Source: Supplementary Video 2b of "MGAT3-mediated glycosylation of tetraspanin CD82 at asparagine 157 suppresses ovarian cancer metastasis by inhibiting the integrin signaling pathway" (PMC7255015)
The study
The authors express Flag-tagged CD82, versions lacking particular N-glycosylation sites (such as N157Q), or an empty control vector (MCS) in human ovarian cancer cells, and test what glycosylation of CD82 does to adhesion, migration and integrin signalling.

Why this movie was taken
It is one of six (2a-f) from a high-content migration assay. Stable ES2 cells (control, CD82 or N157Q), with or without RGD peptides, which compete with fibronectin for integrin binding, were seeded on fibronectin-coated wells after serum deprivation and followed for 4 h at 37 °C on an Operetta system. Which cell line and treatment 2b shows is not stated. Single panel, 34 frames. Cells appear grey-white on black; the contrast method is not stated and no fluorescent marker is named for this assay. Coloured lines appear to be software tracks of individual cells, with colours only telling tracks apart. No clock or scale bar is visible; frame interval unknown.

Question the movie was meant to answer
How do the individual cells move on fibronectin over the recording, and how far and how fast?

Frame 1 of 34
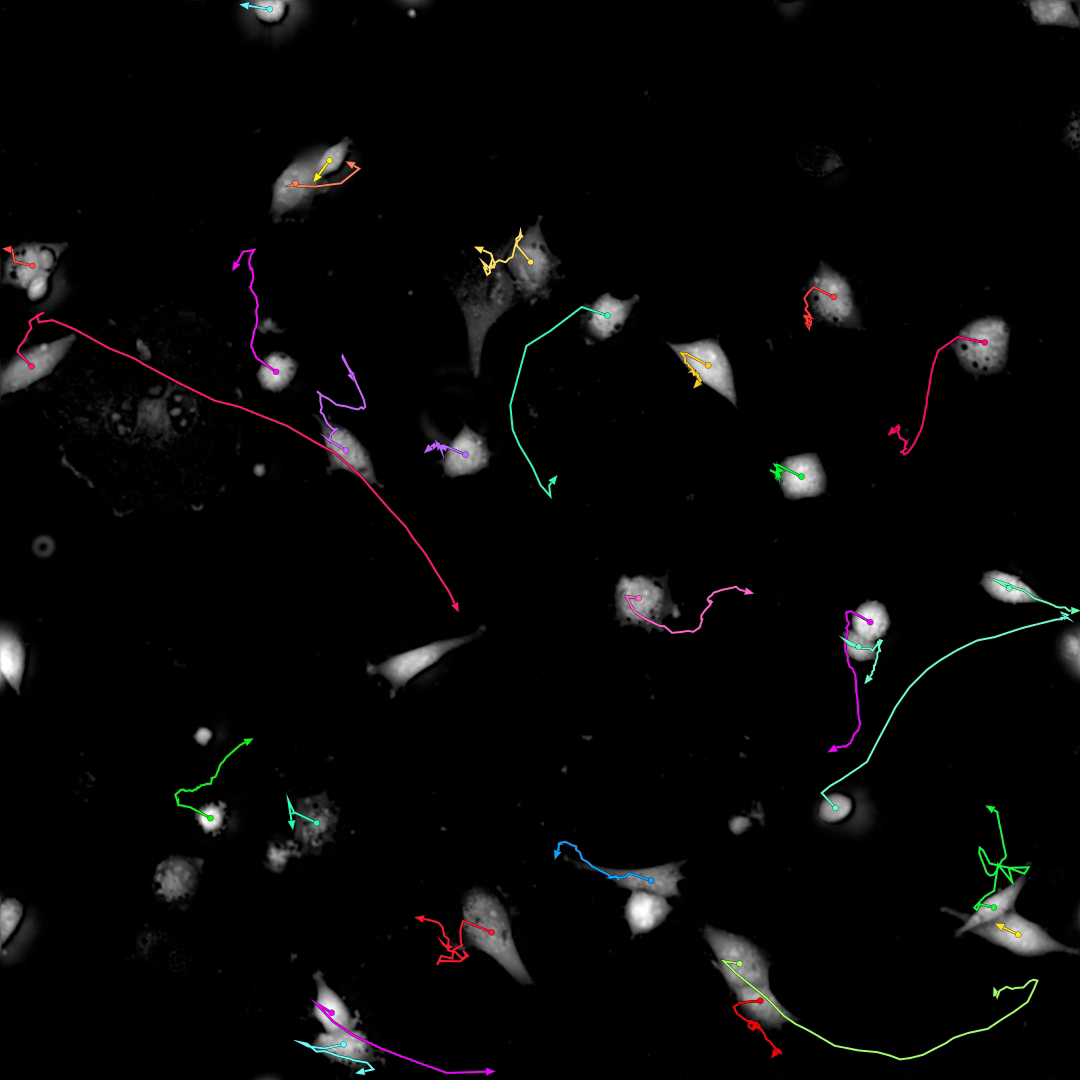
These are ES2 ovarian cancer cells, sparse enough that most must crawl alone on fibronectin. In adherent cells generally, integrins such as α5β1 grip fibronectin's RGD motif, actin polymerization pushes the front forward, and myosin contraction pulls the body and releases the rear. Too little grip gives no traction, while too much can pin the cell. CD82, a membrane tetraspanin, associates with integrins and can alter their clustering, trafficking and signalling; the study asks whether its N-glycans matter for this, with RGD peptide competing for the integrin. This movie's condition is unstated, so it cannot yet be tied to either.

The cells are at different stages of attachment. Some remain compact and round, others are polygonal with short protrusions, and several are drawn into spindles with tapered ends, so many have already gained adhesion and polarity. If brightness reports optical thickness, as seems likely, the bright round cells are thick and weakly spread, and the faint, very broad cell is extremely flat. Dark round spots in several cells are probably vacuoles.

The overlaid tracks already plot later positions, predicting long, persistent runs in some cells and cramped wandering in others. Many begin with the same small jog, probably a stage shift rather than migration.

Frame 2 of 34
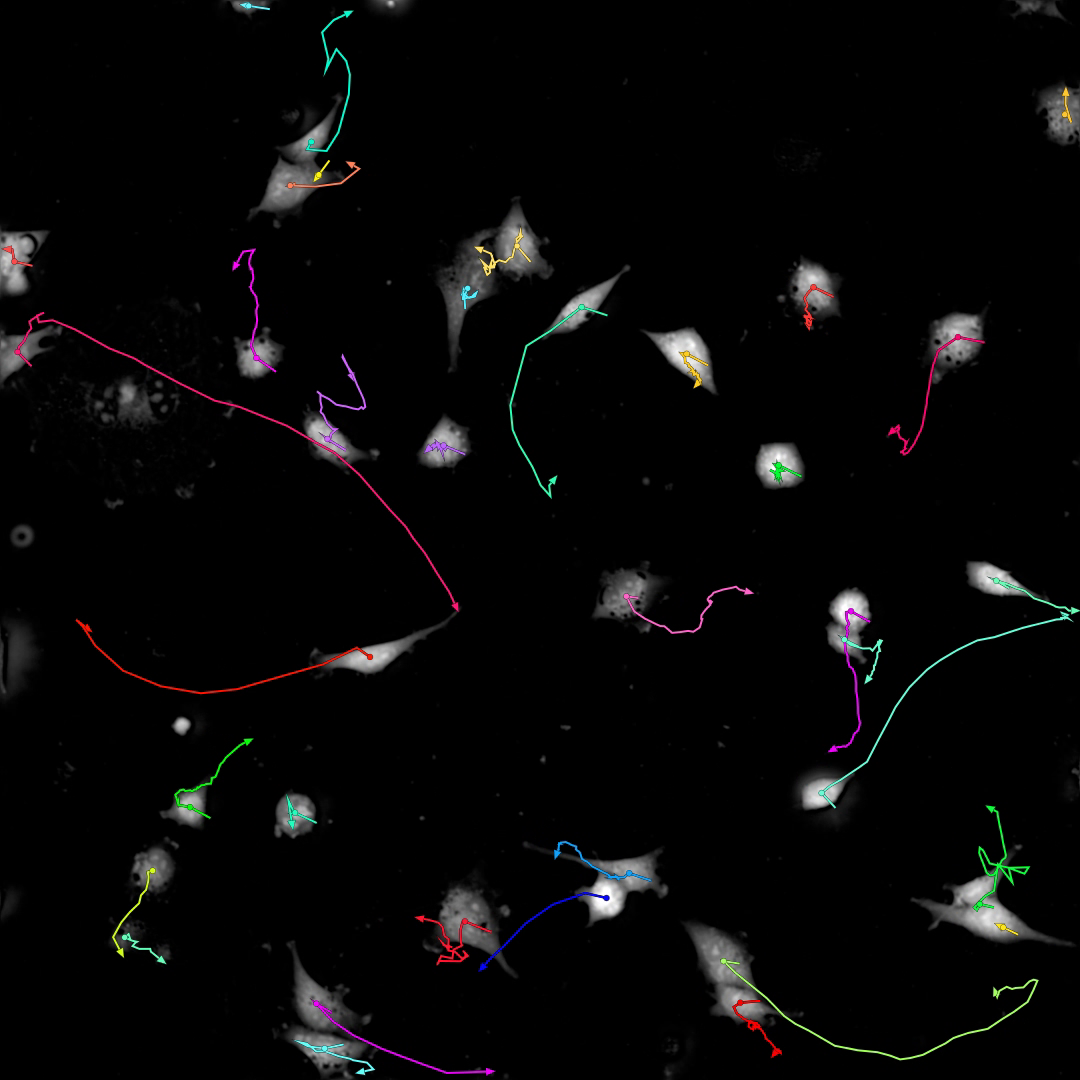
Several cells are turning early attachment into polarity, but few have travelled yet. Debris and cells shifted together, confirming that the shared first jog is not migration.

The spindle cell left of centre is migrating: its body and leading end have advanced while the tip of its tail has stayed nearly in place and the tail has thinned. Protrusion is thus outpacing rear release, probably because adhesions at the tail still hold against myosin-driven pulling. A polygonal cell above the centre has stretched into a spindle with almost no net travel, so here polarization precedes movement. Near the right side, a round cell has become teardrop-shaped, its tip pointing along its later track, and some vacuolated cells have become more angular and fainter, consistent with flattening. Other compact cells hardly change.

The touching upper pair has partly separated. One gets a new track as its old one slips to the junction, so some short tracks probably reflect segmentation errors rather than poor motility.

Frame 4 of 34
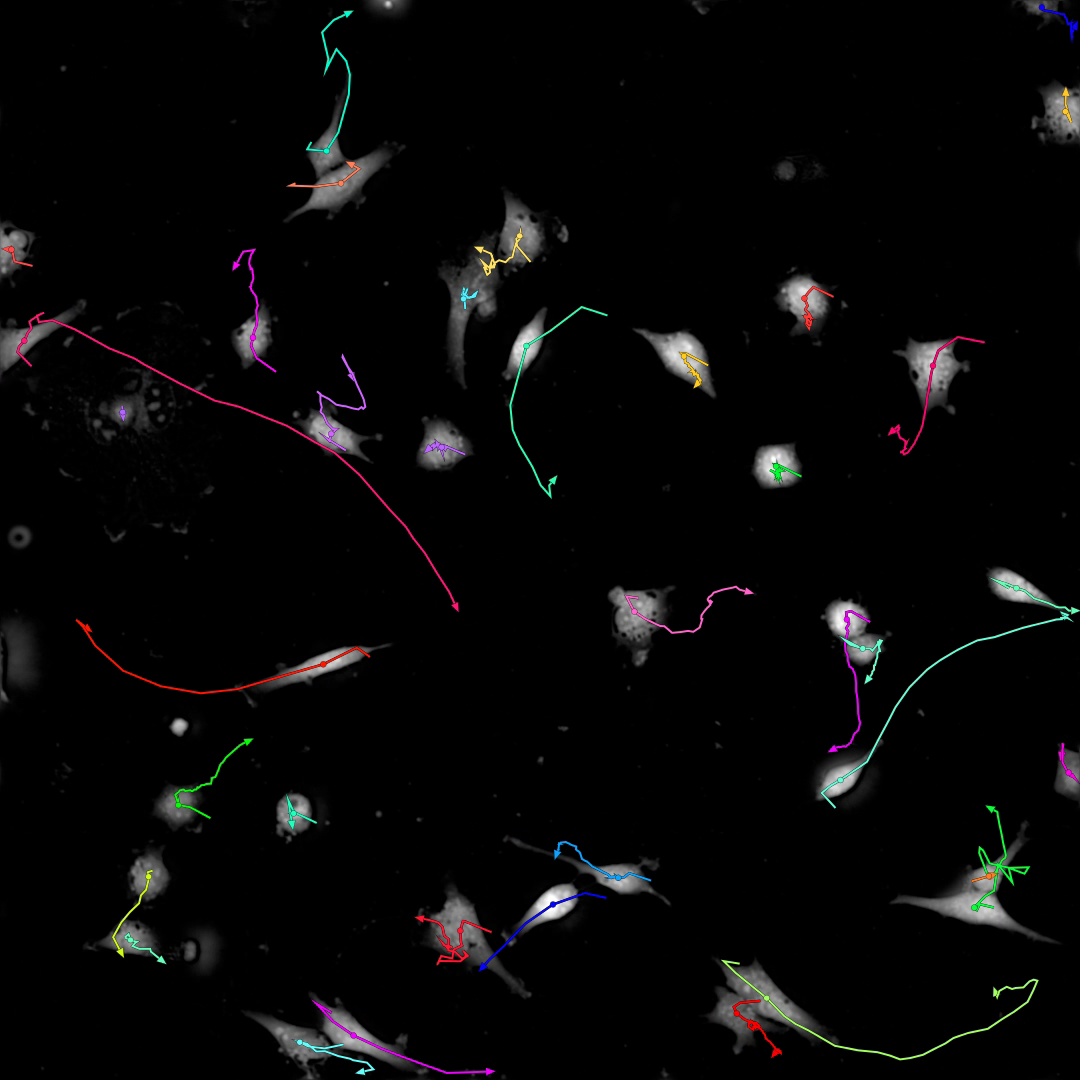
Several cells now complete the crawling cycle, converting shape change into travel. In the spindle cell left of centre, the held tail has shortened while a thin front extended, and then the body moved into that front. This supports the earlier idea that rear adhesion was holding it back; myosin-driven contraction probably broke that grip.

The spindle cell above the centre takes a different route. It pulled in both ends and became compact, then re-elongated on a steeper axis and moved on as one cell. Its first polarity was therefore short-lived, and this looks like partial loss of adhesion followed by repolarization rather than division.

Near the bottom, a bright round cell pushed out a foot on the side away from its touching neighbour, then separated as a spindle. Contact-triggered repulsion is possible, but one encounter cannot show it.

Several compact cells barely moved, so motility varies widely within this one condition.

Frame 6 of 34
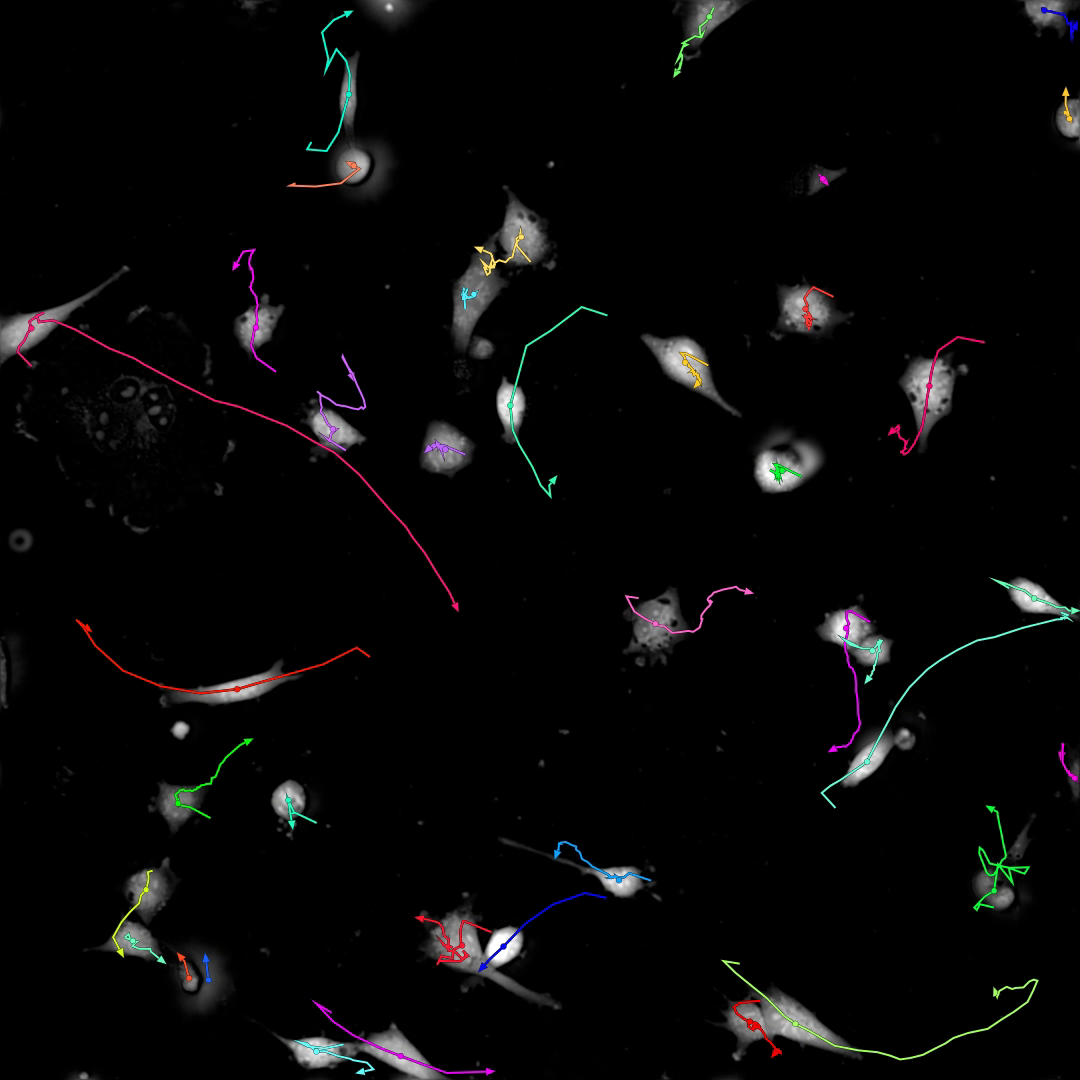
Migration and cell rounding now run side by side. The spindle left of centre keeps gliding along its own axis, its once-thin tail now short and blunt, so rear release is keeping pace with the front.

The upper pair has split into opposite states: one partner slides away as a slim spindle, while the other first withdraws an arm, then becomes a bright sphere. Mitotic rounding or simple de-adhesion would both look like this, because both retract the cell by cortical contraction (PMC10165398). At lower right, a long-armed cell pulls in both arms within one frame and rounds up beside its vacuolated partner, whose arm stays out; one frame later two touching round bodies lie there. Mitosis, with early cleavage, is therefore the likelier reading, though the outlines are faint and a second loose cell could lie there.

The spindle that left its neighbour near the bottom has run into a broad, flat cell and shortened against it, losing its tapered front. Contact may be suppressing protrusion. The neighbouring cell withdraws its short arm yet keeps a long process pointing along its later track, while its body barely moves, perhaps selecting a new front.

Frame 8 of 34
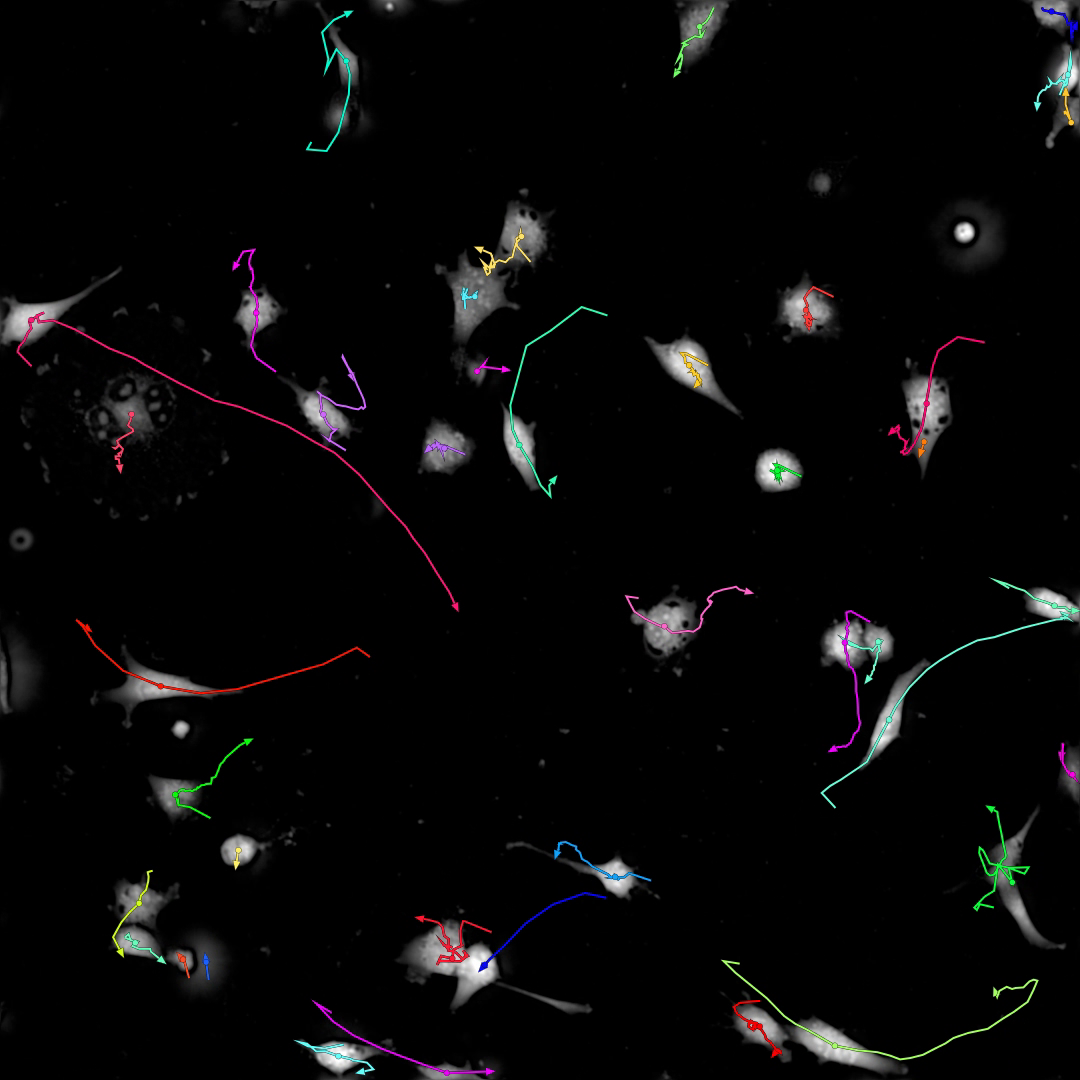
Persistent cells keep renewing their fronts, while other cells round, spread again or are moved without crawling. The spindle left of centre spreads its leading end into a fan with several prongs as its rear tapers again, so fresh protrusion and grip probably sustain its fast run. The bottom-right spindle pulls clear of its neighbour, which stays compact and behind.

The rounded cell of the upper pair jumps back toward its departing partner, then only a faint, blurred body remains there. No daughters can be made out, but a body lifted out of focus would hide them, so weak adhesion and mitosis both remain open. At lower left, a round cell jumps sideways without forming a front, leaving scattered fragments behind, probably passive displacement with torn attachments.

At lower right, a long new process stretches away from the place where two round bodies had lain, next to the vacuolated partner, whose own arm never retracted. What looks like one two-armed cell is therefore at least two cells, one of them spreading again, as daughters do after mitosis.

The spindle blocked by the flat cell now sends a broad foot past the contact, so inhibition was partial; its track ends here as the outlines merge, not because it stopped.

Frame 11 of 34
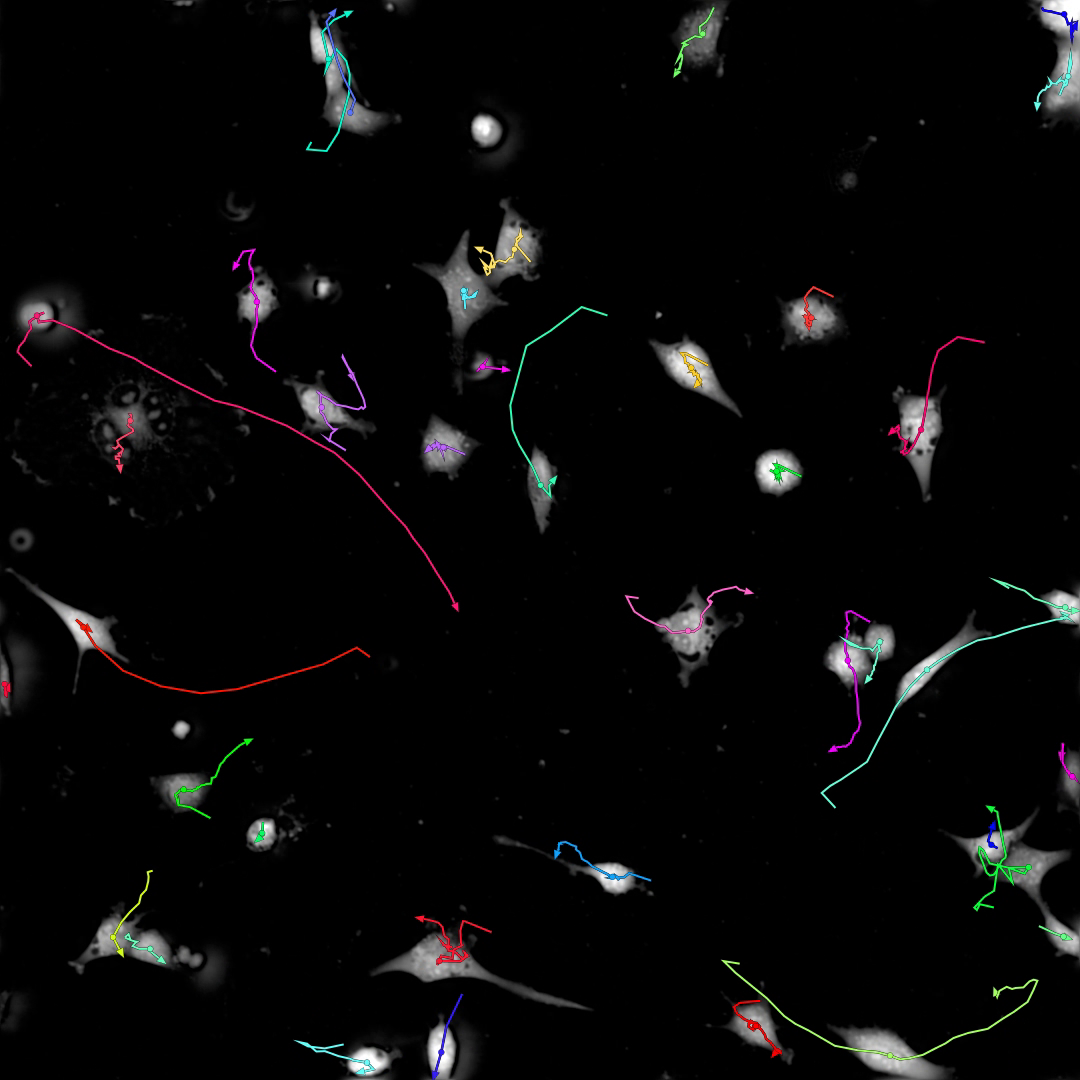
Cells are multiplying as well as migrating. At lower right, where two cells stood before the long-armed one rounded, three are now present: the vacuolated cell, a polygonal cell, and a spindle leaving through the field edge, still tied to the polygonal cell by a tapering strand. The group's summed signal has changed little (within about 20%) despite the extra cell, so a division is probable. In the upper pair, a broad fan-shaped body and a dimmer spindle overlap near where the sphere lay, while the old partner has moved on; this also fits two daughters spreading, though overlap makes the count uncertain.

The spindle left of centre is steering. Of its prongs, the upper one lengthened and drew the body around, while a lower one thinned into a trailing strand; competing protrusions probably pulled against each other. Its advance falls to about a quarter of its earlier pace as this new axis forms.

The spindle that met the flat cell has come out on the far side and re-elongated, so contact delayed it but did not stop it. The flat cell has become triangular and keeps its long tail.

At the left edge, a long-armed cell collapses into a sphere, briefly leaving a thin strand. Adhesion loss and mitotic entry both fit. Several vacuolated and compact cells merely reshape with little travel.

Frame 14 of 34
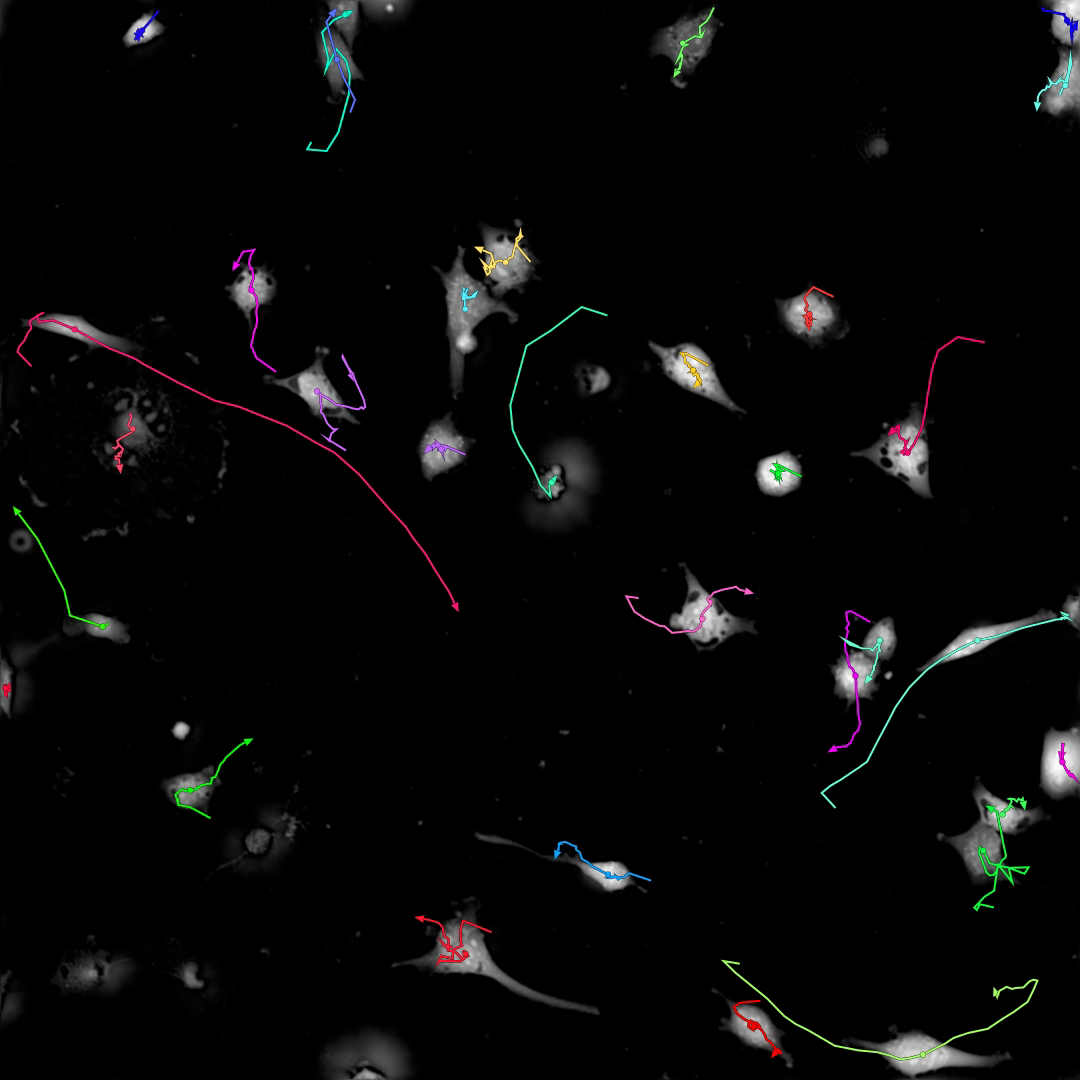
Cell division is probably interrupting the runs of the two most motile cells on the left, while elsewhere cells are losing their hold. The fast spindle left of centre pulled in its prongs and became a sphere for about two frames; now a small elongated cell lies there with a pale round body pressed against its end, as expected if it is splitting. In human cells, integrin adhesions are dismantled at mitotic entry, which lets the cell round (PMC9106588). Its track breaks at the rounding, so its run will be undercounted.

The sphere at the left edge also opened out after about two frames. A second body moved off its outer side through the field edge, a thin thread briefly remaining between them, and the spindle left behind carries only about 60% of the signal measured before rounding. That fits a division better than simple adhesion loss, though the sister is barely in view.

The spindle above the centre rounded too, but blebbed and shrank to a ragged remnant under a blurred halo. The lower-left pair faded into indistinct bodies, so these cells are probably detaching or dying. RGD competition could weaken grip this way, but so could poor health.

By contrast, the right and bottom-right spindles advance steadily. The triangular vacuolated cell at right has extended an arm sideways.

